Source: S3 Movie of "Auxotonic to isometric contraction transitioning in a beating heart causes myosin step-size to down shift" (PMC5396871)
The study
The authors image single myosin motors in the heart ventricle of live transgenic zebrafish embryos (3-4 days post fertilization), using the orientation of a fluorescent tag on the myosin lever-arm to study motor stepping in different phases of the heartbeat.

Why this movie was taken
It is one of four raw example recordings (S1-S4) of candidate single myosins. Embryos express human ventricular regulatory light chain fused to photoactivatable GFP (cmlc2 enhancer); grey level is its fluorescence. A sparse population of tags is photoactivated and imaged by inclined (HILO) illumination. The view is a crop of 11 x 11 camera pixels, shown greatly enlarged in a player window; the slider and buttons are not data. Images were taken at 10 per second (about 100 ms each); no clock or scale bar is shown. The heart was either beating, slowed to 50-60 beats per min with tricaine, or briefly stopped in relaxation with more tricaine; the caption does not say which applies here.

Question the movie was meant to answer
How does the fluorescence in this small patch change over time, and can it be attributed to one tagged myosin?

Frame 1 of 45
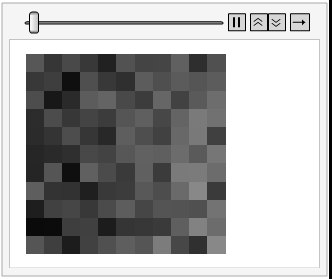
The patch lies within ventricular heart muscle of a living zebrafish embryo, where myosin motors project from the thick filaments of sarcomeres toward neighbouring actin filaments. Each motor uses ATP to bind actin and swing its lever-arm, and many such strokes together shorten the sarcomere and eject blood; in relaxation, most heads stay off actin. The regulatory light chain wraps and stiffens the lever-arm, so its photoactivatable GFP tag should tilt with it. Because a fluorophore emits directionally, its orientation alters the shape of its diffraction-limited image, which is how the authors aim to read lever-arm angle. Sparse photoactivation is meant to leave lit motors far enough apart to be seen singly.

At this moment no single motor stands out: the patch lacks a compact central peak, and signal rises unevenly from one flank to the other amid strong pixel-to-pixel noise. That slope probably comes from tagged myosins beyond the crop or out of focus, though autofluorescence or uneven illumination could also produce it. A tag here may be dark, weakly excited or hidden in this background. One frame cannot reveal the contractile phase. A spot that holds a steady level and then vanishes in one step would support a single tagged myosin.

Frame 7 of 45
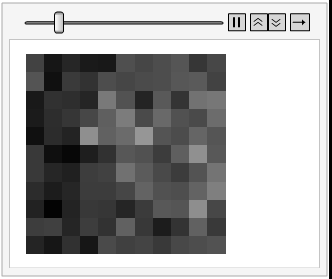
A tagged motor may already be lit: central light rises between the first exposure and the second, then stays raised in every exposure up to the current one, about 0.6 s. Added together, those exposures form one compact peak near the centre, as the blurred image of a regulatory light chain tag should. In any one 100 ms image photon noise breaks that peak into bright points that rearrange, so its shape cannot be read as lever-arm rotation. The rise could be photoactivation or escape from a dark state, but it rests on a single dim exposure, so a chance low reading remains possible.

The broad slope of background keeps its direction, so the surrounding muscle probably did not sweep far through this view. That fits an arrested or quiet phase better than vigorous contraction, but a smooth background would hide small movements, so the heart's state remains open. No single-step loss has appeared.

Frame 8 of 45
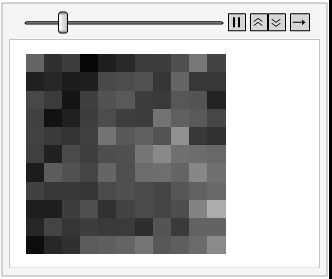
No tagged myosin has clearly switched on, moved or gone dark in this 100 ms step. The total light near the centre hardly changes, but it now forms a loose cluster merging into the brighter flank, whereas one exposure earlier its strongest points were scattered just above the middle. That rearrangement is no larger than the flicker elsewhere, and the brightest point lies at the patch edge, so photon noise explains it as well as a motor carried along by the muscle or a lever-arm tilting its tag.

Even a real motor's stroke would be hard to follow here: single cardiac myosins in an optical trap complete the working stroke within about 5 ms of binding actin, and sometimes in under 0.2 ms [PMC6748826], so one exposure would probably blend the lever-arm's positions before and after it. What persists is the background slope, which still points to diffuse light from the surrounding tissue or uneven illumination. The heart's phase remains undetermined.

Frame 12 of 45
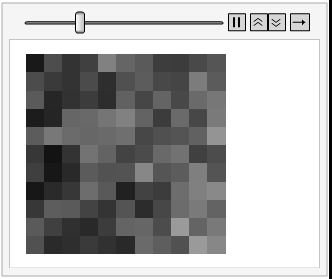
The candidate regulatory light chain tag near the centre keeps a weak but fairly even signal through the first three exposures of these 0.4 s, although its brightest points rearrange. In the current exposure it stands out less, not because the centre dims but because the muscle around it brightens within 100 ms, including several adjoining points on the dimmer side of centre. One motor's tag should not light so wide an area. Out-of-focus tags passing nearer to focus, or a fluctuation in excitation, could do so. Nothing yet shows a lever-arm rotating.

The recording now spans about 1.1 s, roughly a full cycle for a heart slowed to 50-60 beats per minute. The background slope keeps its overall direction despite this brightening, which mildly favours relaxed, arrested muscle, where most heads should be off actin. Because diffuse light would hide small displacements, a beating ventricle is not excluded.

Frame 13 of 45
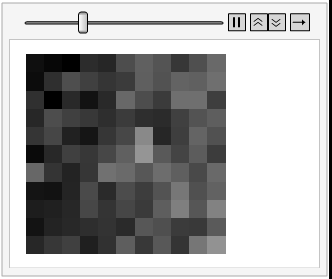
The candidate regulatory light chain tag near the centre re-emerges as light from the wider muscle falls back. The whole patch darkens within 100 ms, in proportion most on the dimmer flank out to its far corner, while central light hardly changes. The preceding brightening was therefore a single-exposure event, and the group that lit on the dimmer side of centre has gone with it, so it was probably part of that brief event or chance noise rather than a motor holding its place. Diffuse out-of-focus tags, muscle passing through focus or fluctuating excitation could each light and darken so broad an area.

Two adjoining points near the centre are now the brightest pair there, with a looser row of raised signal beside them. Central light that persists while its surroundings flicker favours a weakly emitting tag of its own. The pair's elongated shape rests on too few photons to reveal lever-arm orientation, and the heart's phase remains unresolved.

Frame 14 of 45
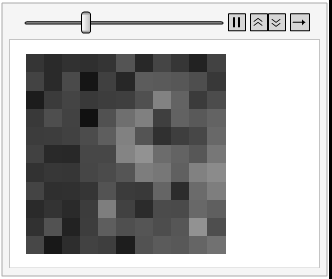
The candidate regulatory light chain tag near the centre strengthens slightly: the strongest central point holds its brightness into a second 100 ms exposure, and several touching neighbours now rise with it. One regulatory light chain tag should spread its light in this way, and the place agrees with that of the earlier exposures. The image is still ragged, because the previous upper partner of that point dims, the group forms an oblique band rather than a compact spot, and points on the brighter flank match it. A dim tag plus photon noise explains the band most simply; two overlapping tags remain possible. Its changed outline cannot be read as a lever-arm swing.

The dimmer flank has regained signal while the upper part of the brighter side has faded, so the fall in wider light was not bleaching. Fluctuating background or slight tissue motion could explain this, leaving the heart's phase open.

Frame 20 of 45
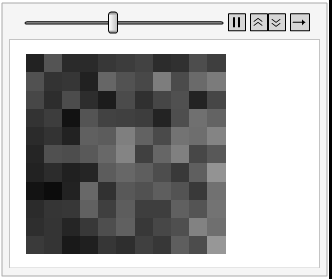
The candidate regulatory light chain tag near the centre emits through all of these 0.6 s, though it still cannot be assigned to one myosin. Its total light stays raised above the surroundings in every exposure and keeps the place it held at the start. By eye it seems to lose focus at about 1.8 s, when isolated brighter points appear above it, and then to return as a touching pair. The summed central light does not fall, so this is photon noise redistributing a weak image rather than a blink or bleaching. A peak that rearranges so freely from one exposure to the next is too noisy to report lever-arm rotation.

The brighter flank briefly gained a compact group of bright points that weakened within 100 ms, perhaps a neighbouring tag or background fluctuation. Such nearby light could contaminate the central signal. The slope keeps its direction through about 1.9 s, more than one slowed heartbeat, mildly favouring relaxed muscle without excluding beating.

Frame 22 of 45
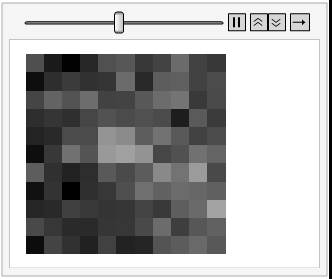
The candidate regulatory light chain tag near the centre now gives its clearest image so far: five touching points form a compact peak well above their immediate surroundings. Over 0.2 s the central light went from a touching pair to a broad, elongated group, then to this tighter, brighter cluster, as expected if one tag's emission is spread by diffraction. It lies where weaker light had already persisted, so a lasting emitter explains it better than a new one.

Photon noise on a steady tag can produce one exposure this bright, so the increase need not be real. If it is, a second tag may have been photoactivated, the muscle may have shifted the tag into sharper focus, or a lever-arm tilt may have improved its excitation. Isolated points on the brighter flank are about as bright, and the change from elongated to compact is too noisy to call rotation. Attribution to one motor still needs a lasting level and a single-step loss, and the heart's phase stays unresolved.

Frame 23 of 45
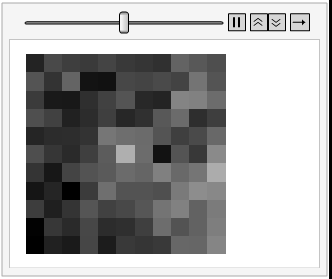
The regulatory light chain tag near the centre probably stays lit through this 100 ms step, returning from its bright exposure to about its earlier level: the strongest point of the previous cluster is still the central maximum, while its four bright partners fall to a modest level. Raised neighbours now surround that point on most sides, as one molecule's blurred image should, although an almost dark point lies just beyond them and one on the brighter edge is about as bright.

Photon noise on a steady emitter is enough to explain the dimming; brief blinking within the exposure, a small focus shift, or a lever-arm tilt that weakens excitation could each add to it. It is not the complete one-step loss expected of bleaching. The peak's fixed place suggests the muscle carried this candidate motor only a small distance, which mildly favours a quiet phase. The change from five bright points to one with a dim surround is too noisy to read as rotation, and one motor remains unproven.

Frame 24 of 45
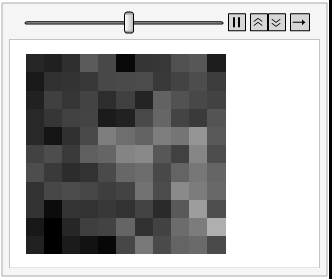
The candidate tag near the centre probably keeps emitting, since its summed light remains well above the surroundings, as it has in nearly every exposure since the second. The former brightest point dims and now shares its level with the neighbour on its brighter-flank side, while touching points above and below stay modestly raised. One regulatory light chain tag's blurred image could look like this, so the lone bright point 100 ms earlier was probably partly noise. The almost dark point beside it has also recovered.

The apparent shift is smaller than the blur of the image itself and could be photon noise, slight muscle movement or a changed emission pattern from a tilting lever-arm; these data cannot separate them. A raised row now links the cluster to a line of brighter points on the flank, so a second tag or diffuse light may contribute. No single-step loss has appeared, so attribution to one myosin and the heart's phase both remain open.

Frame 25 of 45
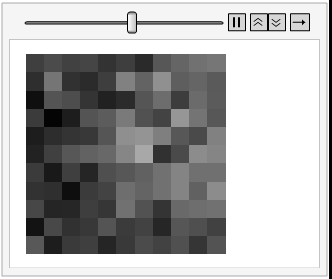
The candidate regulatory light chain tag near the centre again gives a compact image. Four touching points form a block, one of them the brightest in the whole patch, in nearly the same place as before. Apart from the single exposure when the surrounding muscle brightened, central light has now stayed raised for more than 2 s, which strengthens the case for a tagged myosin over chance noise. The small rises and falls of the last four exposures are about as large as photon noise should make them; brief blinking, small focus changes or altered excitation as the lever-arm tilts could hide within them.

The light gains on the upper side of the cluster and fades just below, a shift too small to separate muscle movement or lever-arm rotation from noise. A dim point touching the brightest one is sharper than one molecule's blur alone should produce, so noise still shapes this image. The raised row toward the brighter flank has broken up, weakening my suggestion of a linked second tag. One motor and the heart's phase remain unproven.

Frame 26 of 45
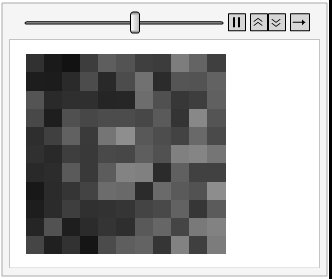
The candidate regulatory light chain tag near the centre falls back from its bright spell but does not go dark. Three of the four points in the compact block drop to near their surroundings, including the one that was brightest in the patch, yet other points just above and below stay bright, so the summed central light returns to about its usual level. This is not a step-like loss, and no dark state or bleaching is needed to explain it.

Light remains in two small groups, above and below a dimmer central row. A split image could come from a defocused or steeply tilted emitter, or from two tags, but isolated points on the brighter flank are as bright, so photon noise is the simpler reading. Much of the upper patch dims too, so a fall in diffuse background lowers the whole scene and probably part of the central light. Neither lever-arm rotation nor the heart's phase can be inferred.

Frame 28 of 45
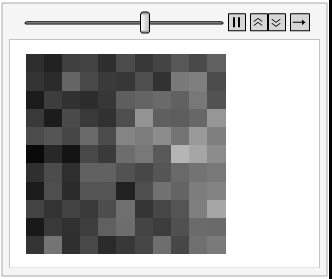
The candidate regulatory light chain tag near the centre keeps emitting at about its usual level over these 0.2 s, first as a touching oblique group and then as a raised row just above centre. Its summed light hardly changes, so this interval shows a weak image rearranged from exposure to exposure rather than a blink and return. The central group now seems to lie slightly higher. Slight muscle movement, a tilting lever-arm or a second tag could do this, but so could photon noise.

A rival source is strengthening on the brighter flank. Touching points there have stayed raised for three exposures, about 0.3 s, and now include the brightest in the patch. A neighbouring tagged myosin is plausible, although the wider flank also brightens, suggesting that background contributes. With light nearly bridging the two groups, the central signal is harder to assign to one motor, and the heart's phase stays unresolved.

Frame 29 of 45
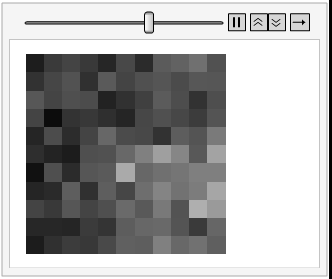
The candidate regulatory light chain tag near the centre neither gains nor loses light in this 100 ms step, although its image rearranges again. One bright point just below centre has mostly modest neighbours, and a separate short row lies obliquely above it, too ragged for one molecule's blur and so shaped mainly by photon noise.

The surrounding light redistributes as well: the upper half of the brighter flank dims while its lower half and the adjoining middle gain signal. A small muscle movement or focus change could carry several tags and diffuse light together, whereas one tilting lever-arm should not alter so wide an area. A redistribution just as large occurred at about 0.7 s without any lasting change, so fluctuating background is the simpler reading unless an offset persists. The rival flank group breaks up after about 0.3 s, weakening my suggestion of a steady neighbouring myosin. No isolated one-step loss appears, so attribution to one motor and the heart's phase remain open.

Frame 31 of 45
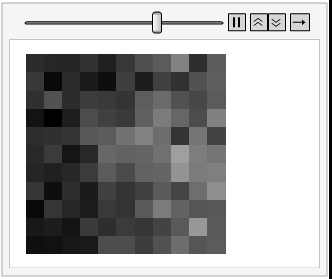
The candidate regulatory light chain tag near the centre loses its sharpest point but not its light over these 0.2 s. The bright point just below centre falls to the level of its neighbours within 100 ms, so it was probably photon noise. In its place a broader group of moderately raised points, at and just above centre, carries at least as much summed light and merges into the brighter flank. Nothing here suggests a dark or bleached tag.

The lasting offset that a muscle shift would require does not appear. Light first drops below centre, then gathers just above it while much of the lower half stays dim, undoing the earlier downward redistribution. A brief movement out and back remains possible, but fluctuating background explains it more simply. Two touching flank points become prominent in the current exposure, too briefly to establish a neighbouring motor. With the background slope intact at about 3 s, relaxed muscle stays mildly favoured, but not shown.

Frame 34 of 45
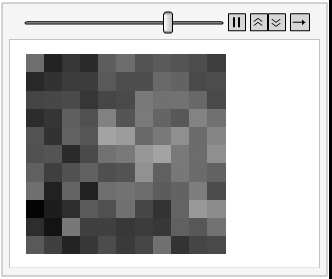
The candidate regulatory light chain tag near the centre enters its second stronger spell, with central light well above the surroundings in all three exposures, but the interval does not isolate one myosin. A touching row first brightens between the centre and the flank. Within 100 ms the whole patch dims and the light becomes a diffuse group that still stands above its surroundings, and then two compact groups appear obliquely on either side of the central point. Two nearby tags, or one defocused or tilted emitter, could make this split pattern. Since it fills only the current exposure, photon noise remains a strong alternative, and it cannot be read as a lever-arm swing.

The wider patch brightens by about a quarter in the last 100 ms, including much of the normally dim flank, as it did for one exposure at about 1.1 s. A single motor's tag should not light so wide an area. Out-of-focus tags, muscle moving through focus or fluctuating excitation are likelier. This weakens my earlier use of the stable background as a hint of relaxed muscle.

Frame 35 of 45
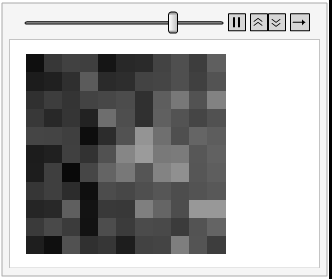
The candidate regulatory light chain tag near the centre keeps standing out while its surroundings darken. Light from the wider muscle drops within 100 ms, most clearly on the dim flank and across the upper patch, while three touching points, at the centre and just toward the brighter flank, form a bright corner. The centre loses about as much light as its surroundings, so its contrast is nearly unchanged: the diffuse contribution has gone and a weak emitter remains.

The group on the dimmer side of centre has largely gone, so the earlier split pattern was probably noise or a brief second source rather than a stable tilted emitter. Raised points still trail toward the flank, leaving room for two tags. A bright pair near the lower edge of that flank also lasts into a second exposure, making a neighbouring tag possible.

The background slope is steep again, so the brightening was confined to one exposure. Neither lever-arm rotation, a single-step loss nor the heart's phase can be established.

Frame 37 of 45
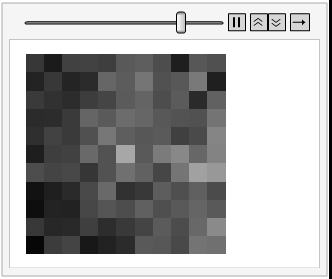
The candidate regulatory light chain tag near the centre may still be emitting, but its light no longer holds together as one molecule's image. Of the bright corner, only the upper pixel stays strong after 100 ms, now paired with its neighbour toward the flank, while the central pixel dims. In the next exposure that pair fades and the central pixel becomes the brightest in the patch, with mostly modest neighbours. Muscle carrying a motor up and back by about a pixel, or two blinking tags, could do this. Photon noise on a weak emitter is simpler, because one molecule's blur should not shrink to a lone pixel, so neither displacement nor lever-arm rotation can be read.

The bright pair near the lower flank disappears, weakening the case for a steady tag there. Another flank group strengthens at about central height, perhaps a neighbouring tag or diffuse light. The central light's return again argues against permanent bleaching, and the heart's phase stays unresolved.

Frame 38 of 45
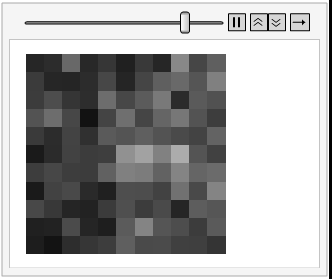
The candidate regulatory light chain tag near the centre regains an image more like one molecule's blur. The central pixel stays bright for a second exposure, and its neighbour toward the flank and the two pixels below them brighten into a touching block. A persistent weak emitter is therefore likelier than the lone pixel of 100 ms ago suggested, although that sharp shape was still probably noise.

A second short column of raised pixels, including the brightest in the patch, now stands two to three pixels toward the flank, while the edge group beyond it fades. Two tagged myosins with overlapping light are plausible, which makes attribution to one motor harder. The central light spreads toward the flank while the flank light retreats toward the centre, so muscle carrying both tags together explains this poorly; independent blinking or photon noise fits better. A single exposure of this joined pattern cannot report lever-arm rotation or the heart's phase.

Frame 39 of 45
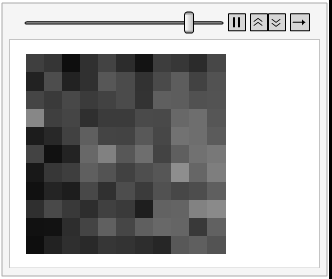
The candidate regulatory light chain tag near the centre abruptly sends much less light, the largest central fall so far: all four points of its touching block drop within 100 ms, and the centre is left near the level of its surroundings. The flank beyond stays lit and brightens over much of its width, so a general drop in excitation explains this poorly. A dark state, bleaching, loss of focus or a lever-arm tilt into weaker excitation could. A smaller central fall at about 3.5 s reversed within 200 ms, so only lasting darkness would count as one-step loss from a single myosin.

A weak group appears just on the dimmer side of centre, while the former short flank column shrinks to one bright point. The muscle did not clearly carry both sources one way, and noise could make either remnant. The heart's phase stays unresolved.

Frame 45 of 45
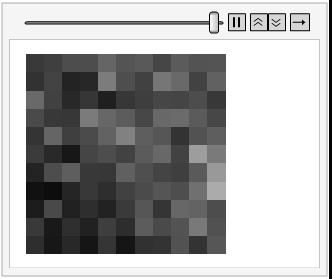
The candidate regulatory light chain tag near the centre stays weak for about 0.3 s after the drop at about 3.8 s, then returns, so that drop was probably not permanent bleaching. Three low exposures in a row are more than photon noise on a steady tag should usually give. At about 4.2 s two points flare strongly, one at the centre and one just toward the flank, with a dimmer gap between and a bright point just above. Two tags brightening together, or one defocused or tilted emitter, could split the image this way. The flare fades within 100 ms, so noise or a brief burst remains possible, and no lever-arm rotation can be read from it.

A modest oblique group outlasts the flare, then only a raised point just above centre and weak neighbours remain. Meanwhile, touching points at the flank's edge brighten over the last two exposures, making a neighbouring tagged myosin plausible.

Over the last 0.7 s central light averages about a third below its earlier level, but it flickers rather than ending in one lasting step. A weak tag near the centre is likely, a single motor is not proven, and the heart's phase is unknown.

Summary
In ventricular muscle, myosin heads use ATP to bind actin and swing their lever-arms, which shortens sarcomeres and ejects blood. The regulatory light chain sits on the lever-arm, so its photoactivated GFP tag should tilt with it and alter the emitted image.

In the first exposure no tag stood out from a background rising toward one flank. From the second, weak light persisted near the centre. Averaged over the movie it forms one compact peak, although photon noise breaks it up in single exposures. It stayed fairly even to about 1.9 s, was somewhat stronger at 2.0-2.4 s and 3.0-3.4 s, fell sharply at 3.8 s, flared at about 4.2 s and ended weak. The whole patch brightened for one exposure at 1.1 s and again at 3.3 s. A weak emitting tag is likely, but no lever-arm swing or contraction could be read. The companion recordings S1 and S2 lose their central light rhythmically, about 2.7 and 2.2 times a second, within the usual zebrafish heart rate of 120-180 per minute [PMC8533103]. No such deep rhythmic dimming occurs here, which favours a quiet or arrested heart, though slow, small beats could be missed.

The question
The movie answers this partly. It shows how the light changes: central fluorescence is near its surroundings in frame 1, raised from frame 2, masked by brighter surroundings in frame 12, compact in frames 22 and 25, split in frame 34, nearly gone in frame 41, back in frames 42 and 43, and weak again in frame 45. The late fading could be bleaching, but the recording ends too soon to tell.

One fixed, compact emitter fits most of the record, but attribution to one tagged myosin is not shown. The rise after frame 1 rests on one dim exposure, the drop at frame 39 reversed, no steady level ended in lasting one-step loss, and nearby light overlapped the centre (frames 28, 34 and 38). Single-exposure noise, about a quarter of the central signal even after summing its whole area, prevents reading orientation.

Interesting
1. Central light persists in one place for most of 4 s, then stays weak for 0.3 s from 3.8 s and partly returns. I have fairly high confidence in a real emitter. Most earlier flicker is no larger than noise; the late weakness probably is larger, and could be a GFP dark state, focus loss or lever-arm tilt. Compare summed central intensity with control patches and untagged siblings, vary excitation power and polarization, and test immobilized tags.

2. Light sometimes splits into neighbouring groups (3.3 s, 3.7 s), and its mean position lies slightly nearer the flank after 3 s, by about a fifth of the blur width. Two tagged myosins, slow muscle drift, or one defocused or tilted emitter could cause this. Confidence is low: each pattern was brief and the shift is barely beyond chance. Fit one- and two-emitter models to the raw photon counts, and repeat with sparser photoactivation.

3. Much of the patch brightened for a single exposure at 1.1 s and at 3.3 s, too widely for one tag. Muscle passing through focus, or an excitation fluctuation, could explain it. I am fairly sure the brightenings occurred, but unsure that they are biological. Record heart motion and laser power simultaneously, and compare beating with arrested hearts.

